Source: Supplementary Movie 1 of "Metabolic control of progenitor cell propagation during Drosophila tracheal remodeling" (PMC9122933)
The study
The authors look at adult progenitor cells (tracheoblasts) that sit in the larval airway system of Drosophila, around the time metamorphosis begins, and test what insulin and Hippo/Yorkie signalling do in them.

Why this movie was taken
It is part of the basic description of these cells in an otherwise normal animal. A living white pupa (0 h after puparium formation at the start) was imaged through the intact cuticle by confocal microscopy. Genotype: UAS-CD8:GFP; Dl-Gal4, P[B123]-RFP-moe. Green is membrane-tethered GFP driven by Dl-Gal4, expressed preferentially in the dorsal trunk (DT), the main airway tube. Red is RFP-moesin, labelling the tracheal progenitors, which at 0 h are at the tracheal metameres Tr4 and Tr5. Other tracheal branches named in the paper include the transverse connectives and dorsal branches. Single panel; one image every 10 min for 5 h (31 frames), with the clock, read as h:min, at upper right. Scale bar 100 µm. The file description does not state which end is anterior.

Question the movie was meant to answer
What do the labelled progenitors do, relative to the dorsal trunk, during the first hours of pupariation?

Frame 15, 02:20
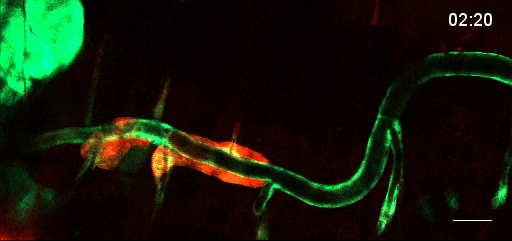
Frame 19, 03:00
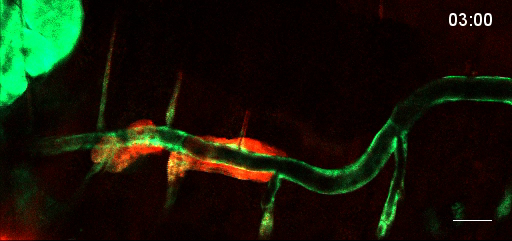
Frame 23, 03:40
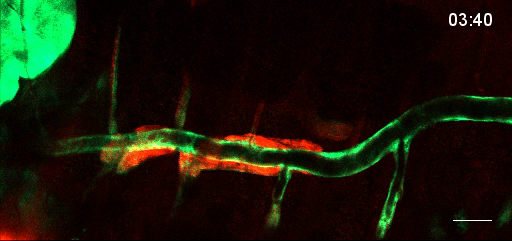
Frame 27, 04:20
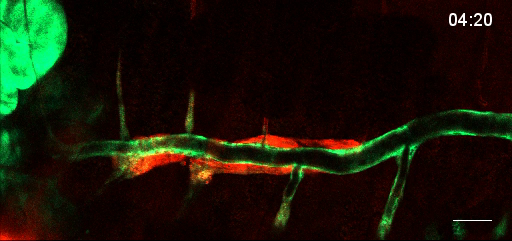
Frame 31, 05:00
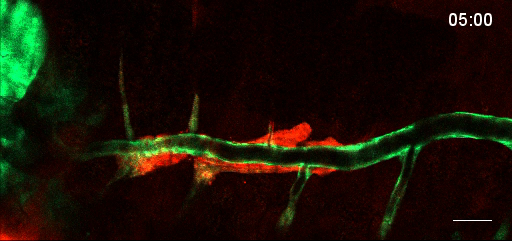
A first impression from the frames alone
The leading progenitors snap back, round into a club and peel off the trunk while their rear stays anchored near the dorsal branch. Seen: the sheet is long, thin and narrow-waisted at 04:20. By 04:30 its tip has withdrawn roughly 80-100 µm and become a blunt club, which bends away from the trunk wall and keeps shortening to 05:00. The mass at the dorsal-branch base stays in place, so the recoil ends on an anchor. Inference: the sheet carries tension balanced by front adhesion, and that adhesion failed after the neck thinned between 03:50 and 04:20. A fast loss followed by slow shortening resembles elastic then contractile retraction. My notes say two other normal pupae lack a comparable recoil, so it may be an accident that still exposes the mechanics.

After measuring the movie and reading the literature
Migrating airway progenitor tip lets go and shortens
In one normal fly pupa, the leading tongue of airway progenitor cells shortened to about half its length within ten minutes and curled off the main air tube, while other progenitors along the same tube carried on advancing.

This rests on one event, on one flank of one normal pupa; two other normal pupae, imaged over the same hours, do not show it. The tests that would establish a mechanism (z-stacks, fast imaging, laser cuts, weakened adhesion or myosin) do not exist here.

At the start of metamorphosis, airway progenitors leave their niche and crawl backwards along the dorsal trunk. From 03:10 to 04:20 the dorsal-flank front of the second niche advanced about 17 µm every 10 min. Its leading part became a thin lobe joined by a dim waist to a thicker rear lobe.

The first reader's event is real. Between 04:20 and 04:30 the tip withdrew 73-88 µm, depending on the landmark. The lobe became about half as long and twice as wide, whichever threshold or waist position was used. Its area was only roughly kept (ratio 0.8-1.4), and the lobe had dimmed at 04:10, so a focus contribution is not excluded. The ventral front did not follow at that step, though its mask is noisy later. No frame was repeated and the field did not jump. The club then bent off the trunk. A small red trace stayed on the wall for two frames, perhaps retraction fibres, perhaps dorsal-branch signal.

Two details change the story. The recoil ended on the rear lobe, which already reached past the dorsal branch, so a special anchor there is not shown. And a tongue of red cells flat on the trunk under the club moved on at roughly 20 µm per 10 min.

The best explanation is that a leading lobe lost its hold and shortened onto attached cells. That it was stretched is inferred. Elastic recoil cannot be told from contraction at this frame rate. Movement of neighbouring tissue may have been the trigger: haze brightened ahead of the tip at that moment, although stronger haze an hour earlier did no harm.

Lumps or a cleared rear elsewhere in Movie 2, the Movie 3 control and NcadRNAi are different shapes and are not repeats.

The paper describes steady posterior migration. Its Figure 1c''' prints the 5 h frame, club included, without comment. Velocity comes from front positions at two times, in figures covering 0-2 h, so the event is outside the analysis. The nearest paper on these cells concerns direction-keeping signals; rounding after lost adhesion is known in cultured cells. What remains new is one measured in vivo example, useful as a prompt for faster imaging.

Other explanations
The first rival concerns the trigger only, so it is not exclusive with the best explanation. The others compete with it and share the remaining 30%.

Trigger: mechanical dislodging by neighbouring tissue or a body movement, about 35% likely. For: out-of-focus haze ahead of the tip rises from 14.3 to 28.4 at frame 28 and falls to 12.3 by frame 30. Against: a stronger haze (28.7-36.1) at frames 21-23 coincided with normal advance. Spontaneous failure under the sheet's own pull, or photodamage, are the other triggers and cannot be separated.

1. Tip still in place but out of focus: about 10%. For: dimming at frame 26, area ratio variable, projection or single plane not stated. Against: the lobe thickens, keeps a sharp edge and next swings off the trunk.

2. The club is a different group of cells: about 10%. For: two overlapping layers are visible at frames 30-31. Against: the old tip vanishes as a lobe of similar size appears ahead of the same waist.

3. Active reversal of crawling: about 7%. Against: 73-88 µm in 10 min is 4-5 times the forward rate, and the lobe lifts off.

4. Other imaging or handling artefact: about 3%. No repeated frame or field jump.

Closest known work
Nearest paper opened on these cells: PMC12148326 (passages). Same cells and same live migration; fat body Upd2 and planar polarity keep it posterior, and their loss gives sustained bidirectional migration with filopodia at both fronts. The passages read report no detachment or sudden shortening of a normal front.

Nearest paper opened on the mechanism: PMC10165398 (passages). HeLa cells losing adhesion round up over about 15 min by actomyosin contraction and leave retraction fibres. Same kind of event, but in single cultured cells after enzyme.

PMC7050688 (passages): FGF in the same progenitors; no retraction in the passages read.

Not opened, abstract openings only: PMC3167843 (cultured epithelial sheets retract when contacts are cut) and PMC10008632 (contractile muscle-cell sheets rupture and form clusters).

Left as new: one in vivo example in tracheal progenitors, with its size and the continued advance of other cells. Eight searches found no report of it.

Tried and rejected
Field jump, repeated frames and trunk shortening: not the cause.

Focus loss: disfavoured but not excluded. Strict area conservation, my earlier wording, did not survive varied thresholds and waist positions (ratio 0.8-1.4); halved length and doubled width did.

Ventral front as control: holds for frames 27-28, but its mask is noisy at other thresholds.

Tip tracker in a check at threshold 60 picks up neighbouring haze or the wall trace at some frames and was not used.

High-threshold tracker gave false retreats in the Movie 3 control and Movie 2. At lower thresholds the upper control front falls by at most 3-4 px (recovered); the lower control front falls 9 px at threshold 60 and 20 px over two frames at threshold 90, then recovers as the thin front dims and brightens. In Movie 2 it drops 2-5 px, except at threshold 150 where the mask breaks. None is accompanied by a club or peel in the images.

c4 values before frame 23 jump between structures and were not used.

Bulges in Movie 2 and NcadRNAi and the cleared rear in the Movie 3 control are other shapes with an advancing front; they are not counted as repeats, and no NcadRNAi effect is claimed.

